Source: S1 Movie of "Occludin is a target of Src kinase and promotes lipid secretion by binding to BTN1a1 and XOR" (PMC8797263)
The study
The authors study how lipid droplets are formed, kept and secreted by mouse mammary epithelial cells, and whether Occludin (OCLN), known as a tight junction protein, has a part in this. They compare Occludin-null and control mammary glands and use tagged proteins in cultured cells.

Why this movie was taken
It is part of a live colocalization assay. Mouse mammary epithelial cells express two fusion proteins: mCherry-OCLN (red) and GFP-PLIN2 (green). PLIN2 (Perilipin-2) is a coat protein of lipid droplets that shields them from cytoplasmic lipases. The methods say HC11 cells kept 4 days in differentiation medium with prolactin and imaged on a Zeiss LSM980 confocal; the results text says primary mammary epithelial cells, so the exact cell type is unsure. The results text also swaps the two tags, but the movie caption gives the colours used here. Single panel, both channels overlaid, 78 frames. No drug treatment is mentioned. Scale bar 5 µm. The frame interval is not stated and no clock is printed.

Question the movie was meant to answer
How are the OCLN and PLIN2 signals placed relative to each other in living cells, and how do they behave over time?

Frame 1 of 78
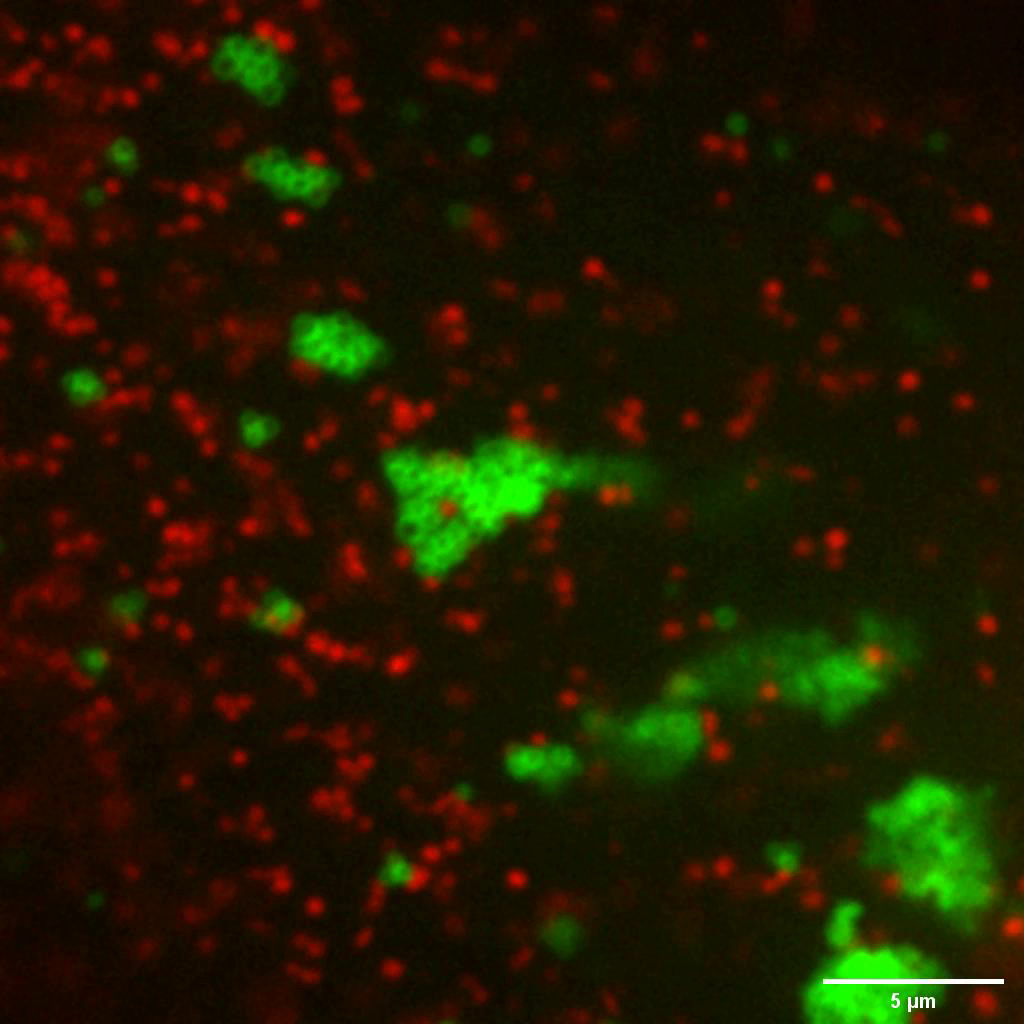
These mammary epithelial cells make milk fat. Triglyceride made at the endoplasmic reticulum buds into the cytoplasm as lipid droplets, and PLIN2 coats each droplet's phospholipid monolayer, shielding the core from lipases. In the lactating gland, droplets grow, partly by fusing, and move to the apical membrane, where they leave wrapped in plasma membrane. Occludin is a four-pass membrane protein best known at tight junctions. Because it spans a bilayer, it would not be expected to sit in a droplet monolayer and should travel on vesicles, so the movie asks whether those carriers meet the droplets, and whether contacts last.

At the start, the droplets are mostly gathered in clusters. GFP-PLIN2 forms a honeycomb of tiny shells around dark lipid cores, in groups from about 1 µm to over 4 µm across, so many small droplets are packed together rather than fused into large ones. mCherry-OCLN marks no junctional line in this plane; it fills the cytoplasm as separate puncta, some in short strings, probably endosomal or secretory vesicles. Most lie free of droplets, but several abut cluster edges, one sits within the large central cluster and another partly overlaps a small one. In such crowded cytoplasm, a single frame cannot separate attachment from chance proximity; shared movement would be stronger evidence.

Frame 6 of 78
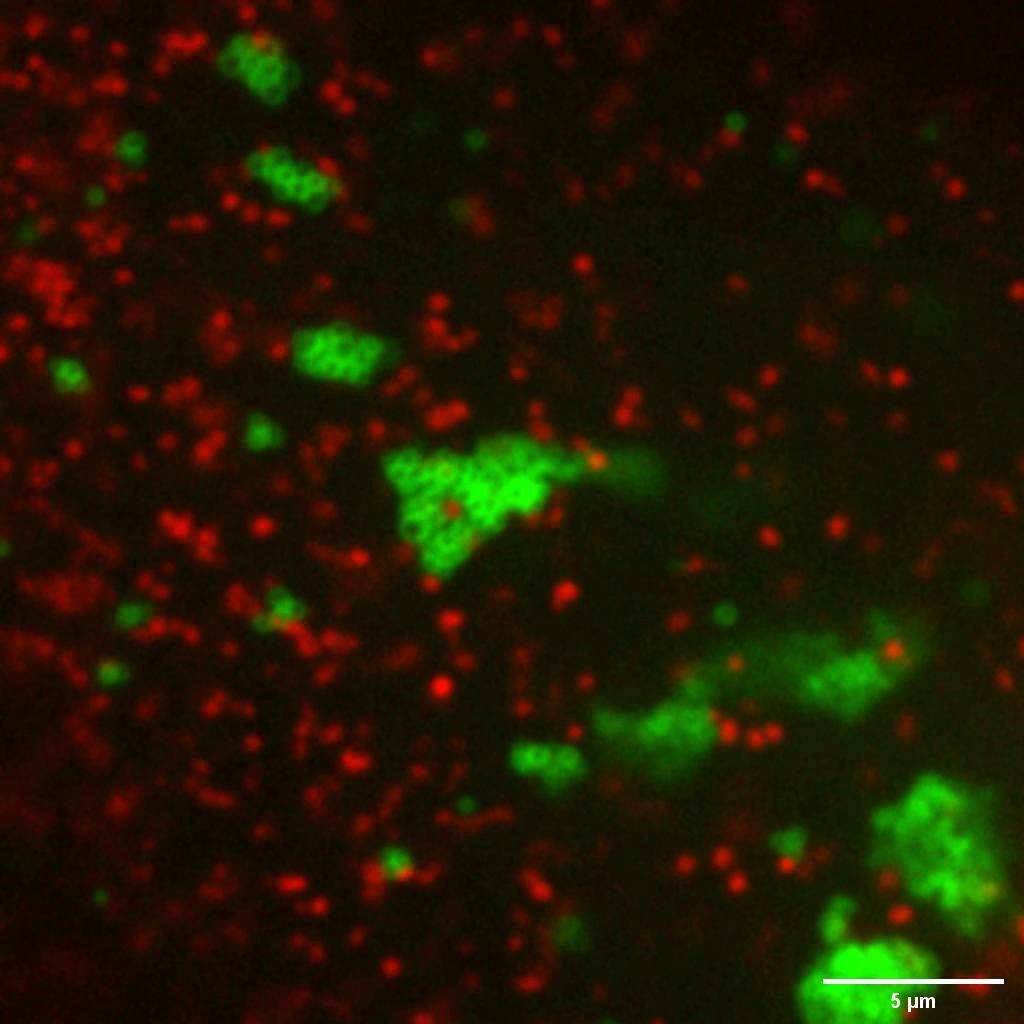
The two compartments move very differently. The droplet clusters barely change while the Occludin carriers around them reshuffle, so many of the free mCherry-OCLN puncta and strings can no longer be matched to their starting positions. These carriers are probably moved by motors along the cytoskeleton and by diffusion, whereas packed droplets may be held by their bulk, crowding or ties to the ER. The large GFP-PLIN2 honeycombs keep their outline and show no clear fusion. A few small clusters at the cell's vesicle-rich side shift by about half a micrometre in different directions, so they are not merely drifting with the field.

Against this turnover, a few contacts last. An OCLN punctum stays inside the large central cluster, though neighbouring droplets could simply be caging it. More telling, OCLN signal remains against the small cluster it overlapped at the start, even as that cluster changes shape, and another punctum persists at the end of a fainter cluster. This favours attachment over chance passing, but Occludin could be on a vesicle docked beside the droplets rather than on their coat.

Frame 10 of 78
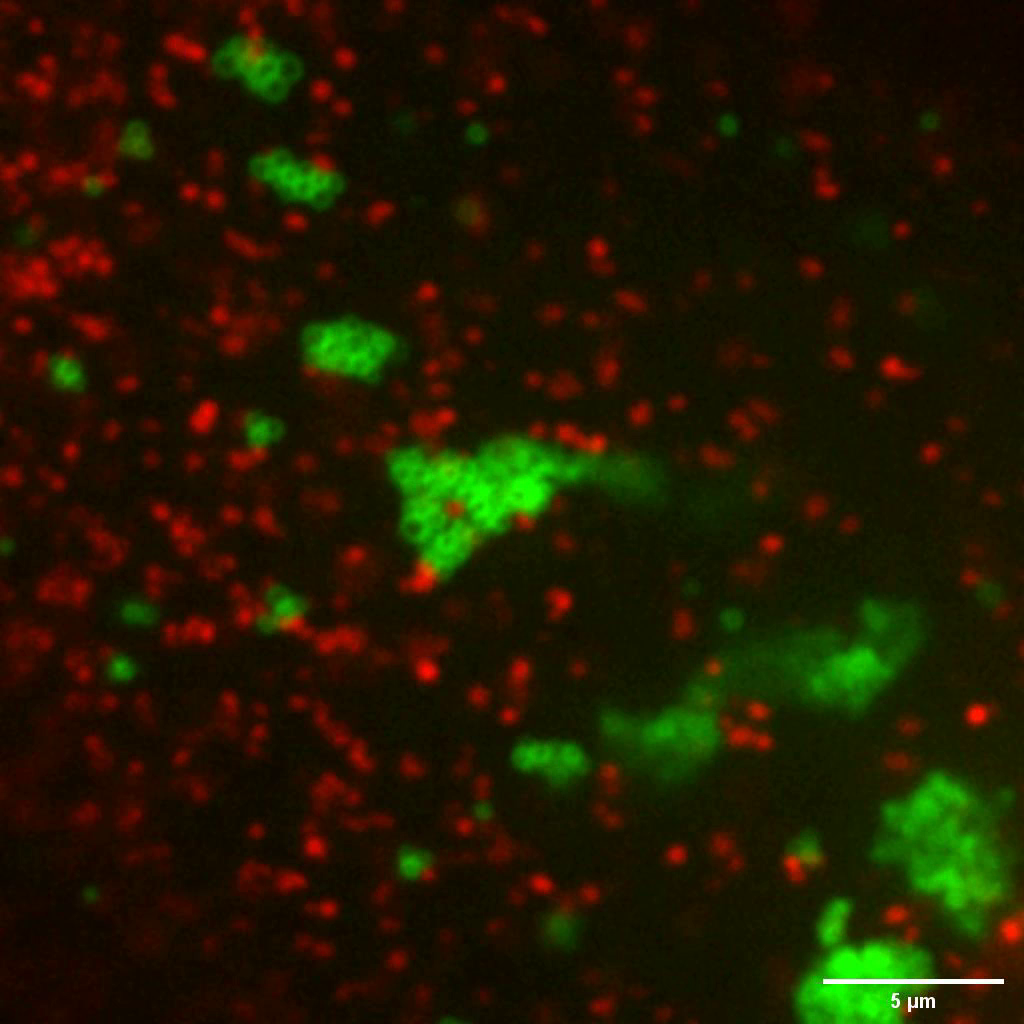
Occludin carriers seem to meet the droplets in two ways: many brief touches and a few longer attachments. Around the compact cluster beside the large central one, mCherry-OCLN appears at one corner, then another, without settling. A small droplet picks up overlapping signal and loses it a frame later, as expected when mobile vesicles brush past near-stationary lipid. The punctum at the end of the fainter cluster has also gone, so that contact, which I had counted as lasting, was temporary.

Other contacts hold. OCLN stays along one edge of the small two-lobed cluster throughout, and the punctum within the central honeycomb remains. Near the large peripheral clusters, a small droplet shifts by about 0.4 µm with OCLN still beside it, which hints at tethering, although one short shared step is weak evidence. The PLIN2 shells of the larger clusters show no clear fusion. Some carriers may be docking, but neither membrane fusion nor transfer of Occludin onto a droplet coat can be seen.

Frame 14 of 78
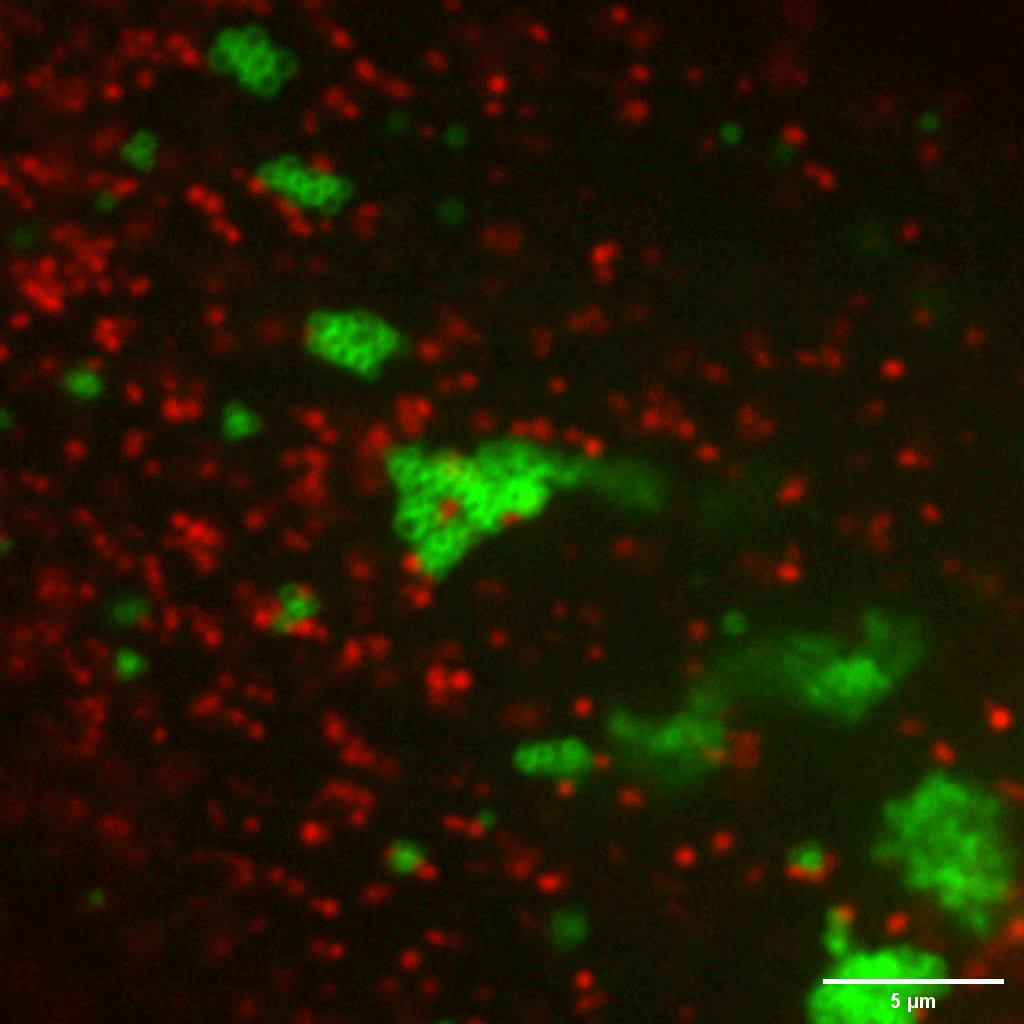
A small droplet group and an Occludin carrier meet and part again, and the lipid does most of the travelling on the way in. Over three frames this group, between the central honeycomb and the vesicle-rich side, moves about 1 µm toward a bright, nearly stationary mCherry-OCLN punctum, touches it and partly overlaps it. One frame later its PLIN2 signal stands alone, the droplets having moved back about 0.4 µm while the carrier withdraws the other way, so the overlap probably reflected close contact or stacking in depth, with no lasting transfer of Occludin. Small droplets are therefore mobile, perhaps through motors or cytoplasmic jostling, while the large clusters still hold their shape.

The two-lobed cluster behaves differently. It shifts about 0.3 µm and keeps OCLN on its side and lower edge, strengthening the case for tethering, although replacement by fresh carriers is possible. OCLN also stays at the lower tip of the central cluster and beside the small droplet near the peripheral clusters. It still sits as discrete patches, more like docked vesicles than Occludin spread through a droplet coat.

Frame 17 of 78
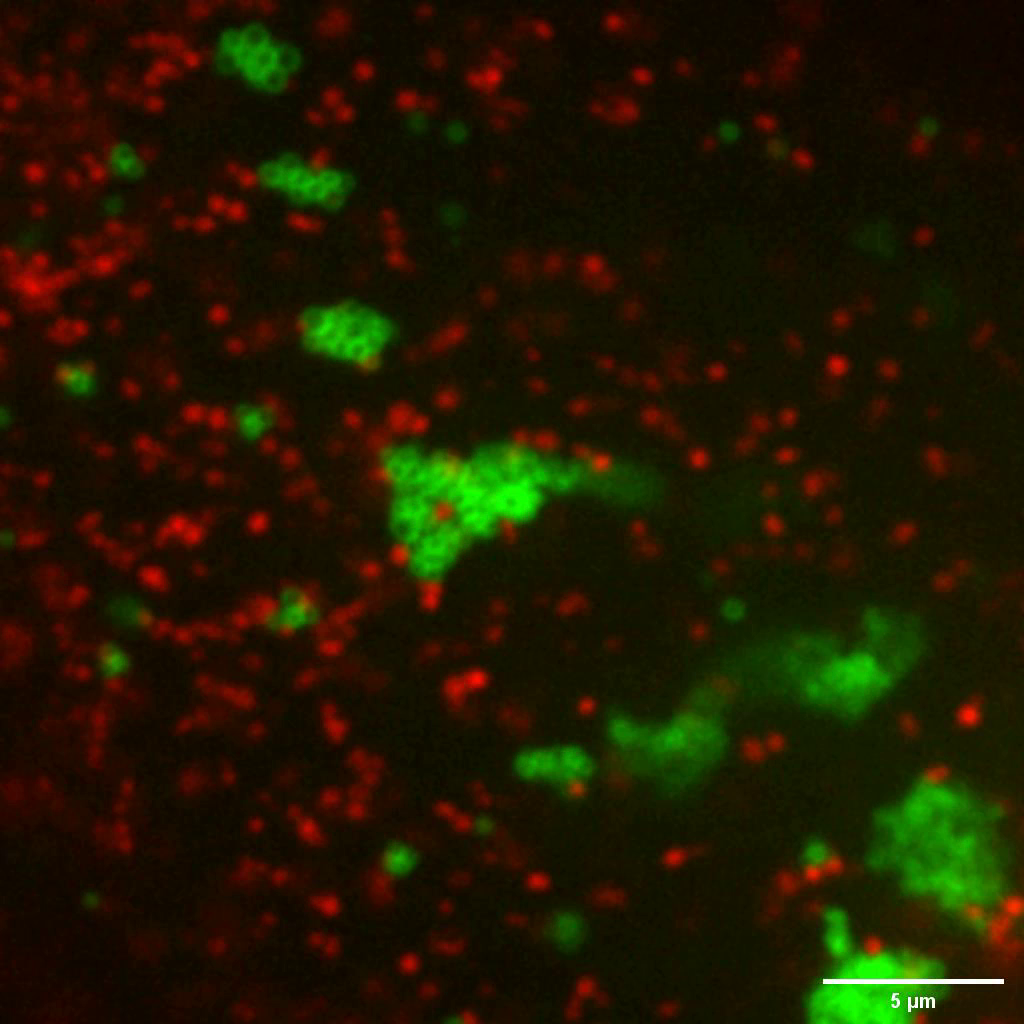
Occludin carriers are lining up on what is probably a shared cytoskeletal route that passes the droplets. Over the last two frames, mCherry-OCLN puncta form a curved row from a faint small droplet, past the two-lobed cluster, toward the tip of the central honeycomb. In the vesicle-rich area, a dense patch also draws out into a streak. A microtubule could guide such rows, as could a thin Occludin-bearing tubule. If it is a track, vesicles delivered along it could keep renewing the OCLN beside the two-lobed cluster, so its steady signal need not be one docked vesicle.

Elsewhere, contacts turn over. A small droplet at the vesicle-rich side keeps OCLN on its upper edge and ends with two partly overlapping spots, while another, below the central honeycomb, loses most of its adjoining signal. The compact cluster gains a partly overlapping spot only in this last frame, so it may be transient. The large honeycombs stay intact, with the central OCLN punctum still inside.

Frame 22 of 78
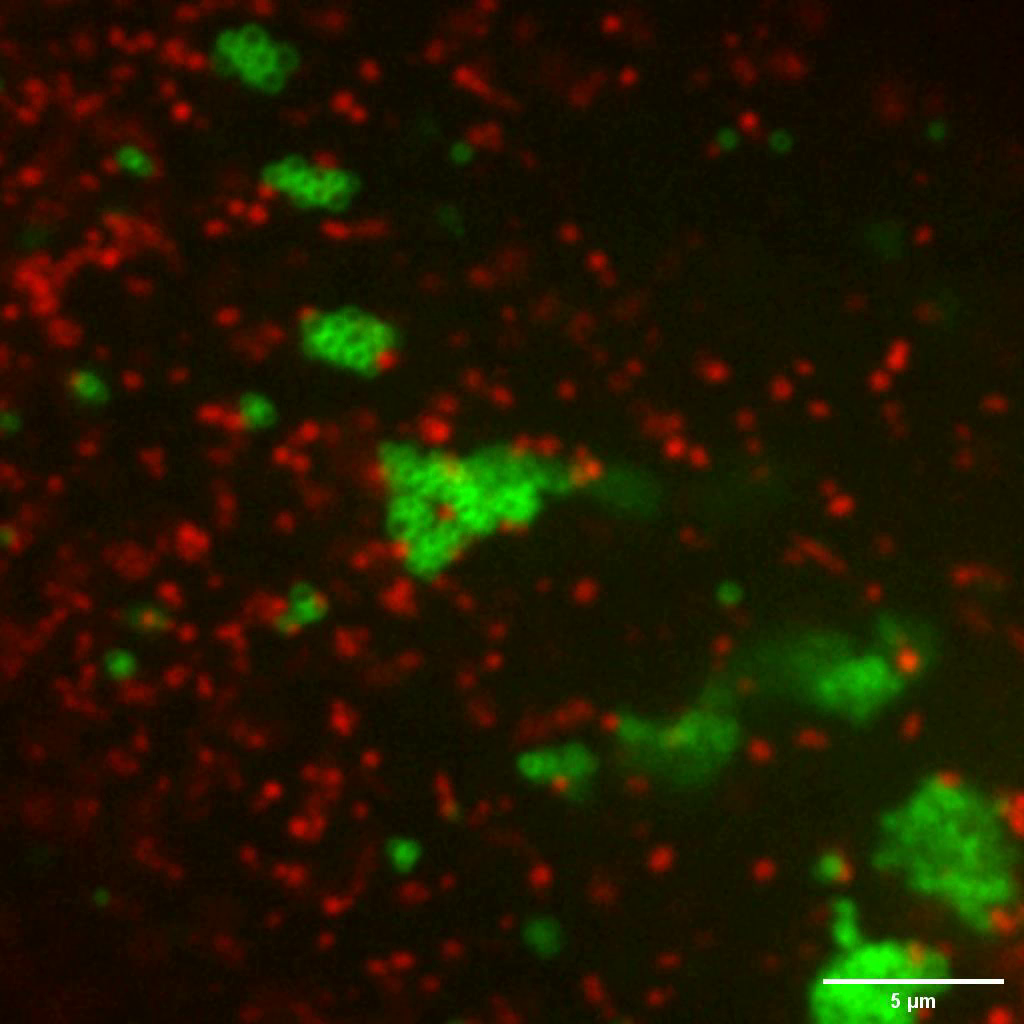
Some Occludin carriers stay with droplets after the traffic around them has dispersed. The mCherry-OCLN row past the two-lobed cluster breaks up within about three frames, yet OCLN remains on opposite sides of that cluster as it shifts about 0.3 µm. The retained signal therefore does not depend on a continuing visible row, which favours local tethering over my suggestion of constant resupply, though single vesicles could still replace one another. The compact cluster's spot, which I thought might be transient, stays at or against its lower-right corner through all five frames.

Contacts also form and dissolve. The faint droplet left of the two-lobed cluster gains an overlapping OCLN spot that lasts about four frames, while the droplet below it loses its spot. A bright punctum, probably one vesicle, travels about 2 µm to overlap a peripheral PLIN2 cluster, with most of its movement in the last two frames; a late burst suggests motor transport, but the overlap could be stacking in depth. The small peripheral droplet and its OCLN shift together, but neighbouring clusters shift similarly, so this is weak evidence for tethering.

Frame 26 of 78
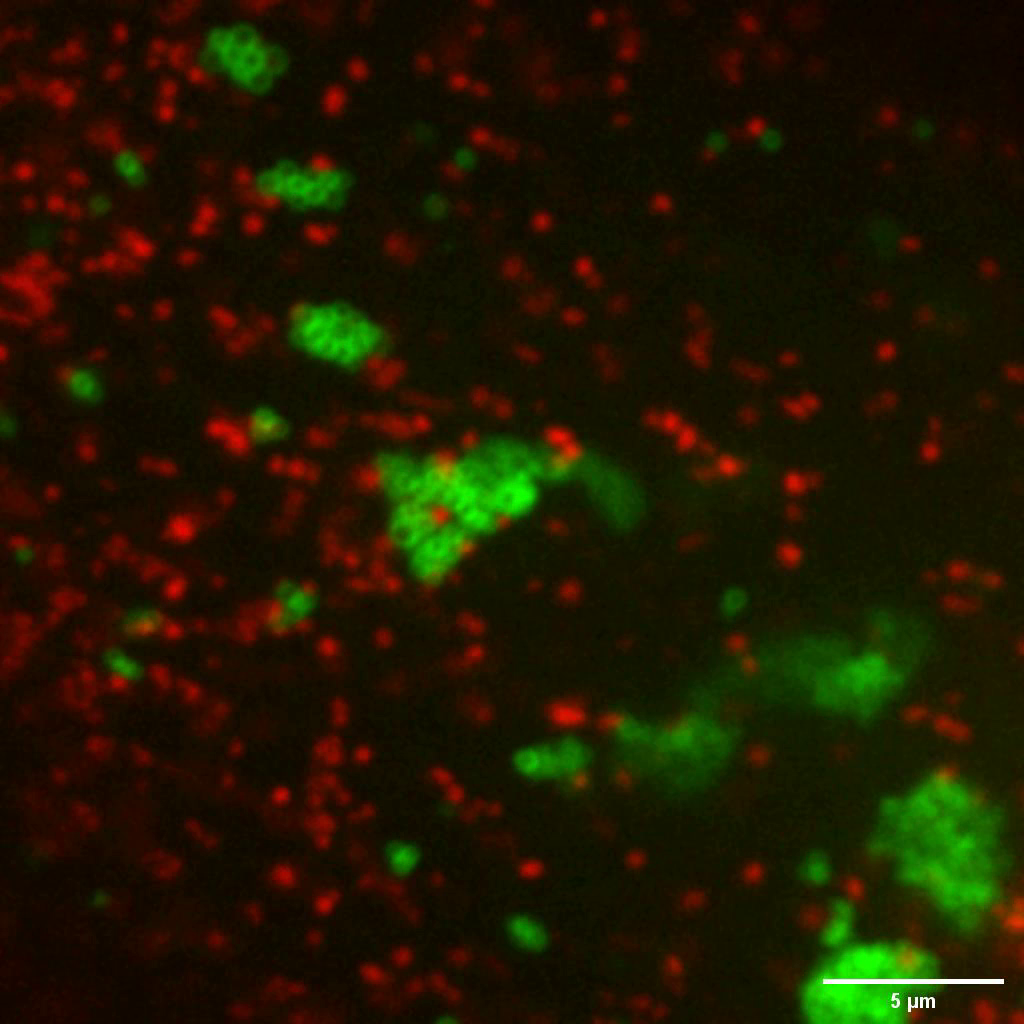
Occludin carriers are letting go of some droplets while staying on others. The bright punctum that reached the peripheral PLIN2 cluster moves along its upper side, remains through three more frames, then is gone in the last one, so it either left or moved out of focus. The spot at the compact cluster's lower-right corner also backs away after the first of these frames. The small droplet near the large peripheral clusters loses its adjoining mCherry-OCLN, which ends separated from it. That weakens my earlier tethering case: the contact was prolonged but reversible.

The central honeycomb keeps its internal punctum, and OCLN persists in its upper notch and where its faint tail begins, even as that tail bends. The two-lobed cluster retains OCLN mainly at its lower-left edge, and the faint droplet to its left is still overlapped. The small droplet beside the central cluster's upper-left corner gains overlapping signal only in the last frame. Between clusters, carriers again form a short diagonal row, probably along a cytoskeletal track. Binding that is intermittent, with different dwell times, would fit this mixture, but chance crowding remains possible.

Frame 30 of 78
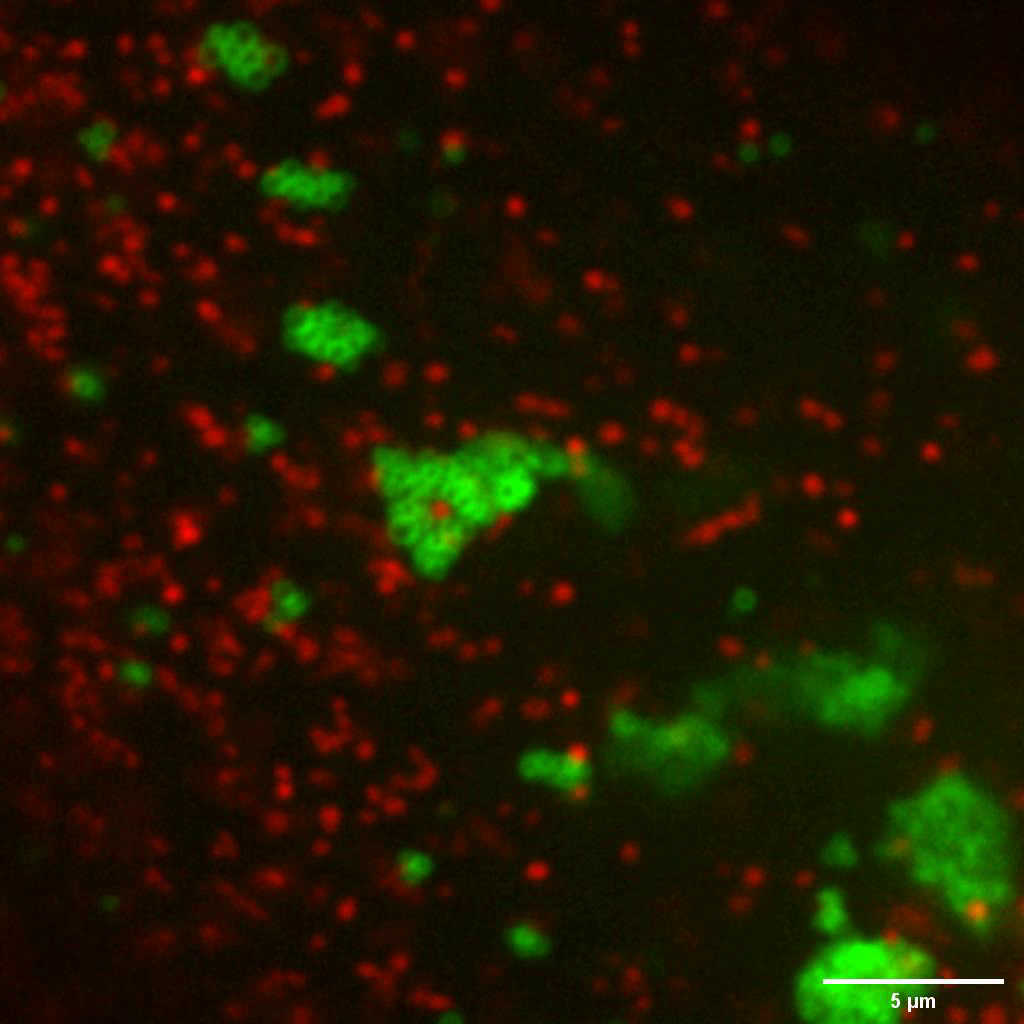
Occludin carriers keep sampling the droplets, and one arrival can be followed most of the way. At the elongated cluster below the central honeycomb, mCherry-OCLN stays at one lower corner throughout. A bright punctum, probably a single vesicle, nears the same end and meets its upper corner only in the last frame. One end thus carries OCLN on two sides, which could mean a favoured docking site or simply crowding.

Droplets move too: a small one near the top jumps about 1 µm toward its neighbour within a single frame, roughly halving the distance between their centres, then stays there beneath an OCLN spot without visibly fusing. So large a step, while its neighbour moves much less, suggests a pull by a motor or a carrier, though its cause cannot be seen.

Other contacts end. The droplet off the central cluster's upper-left corner loses its overlap one frame later, and the faint droplet beside the two-lobed cluster loses most of its signal. OCLN in the honeycomb's upper notch fades, while its internal punctum and the two-lobed cluster's lower-left patch persist. Signal is therefore lost site by site, not across the whole droplet population, and PLIN2 coats still show no spreading of Occludin.

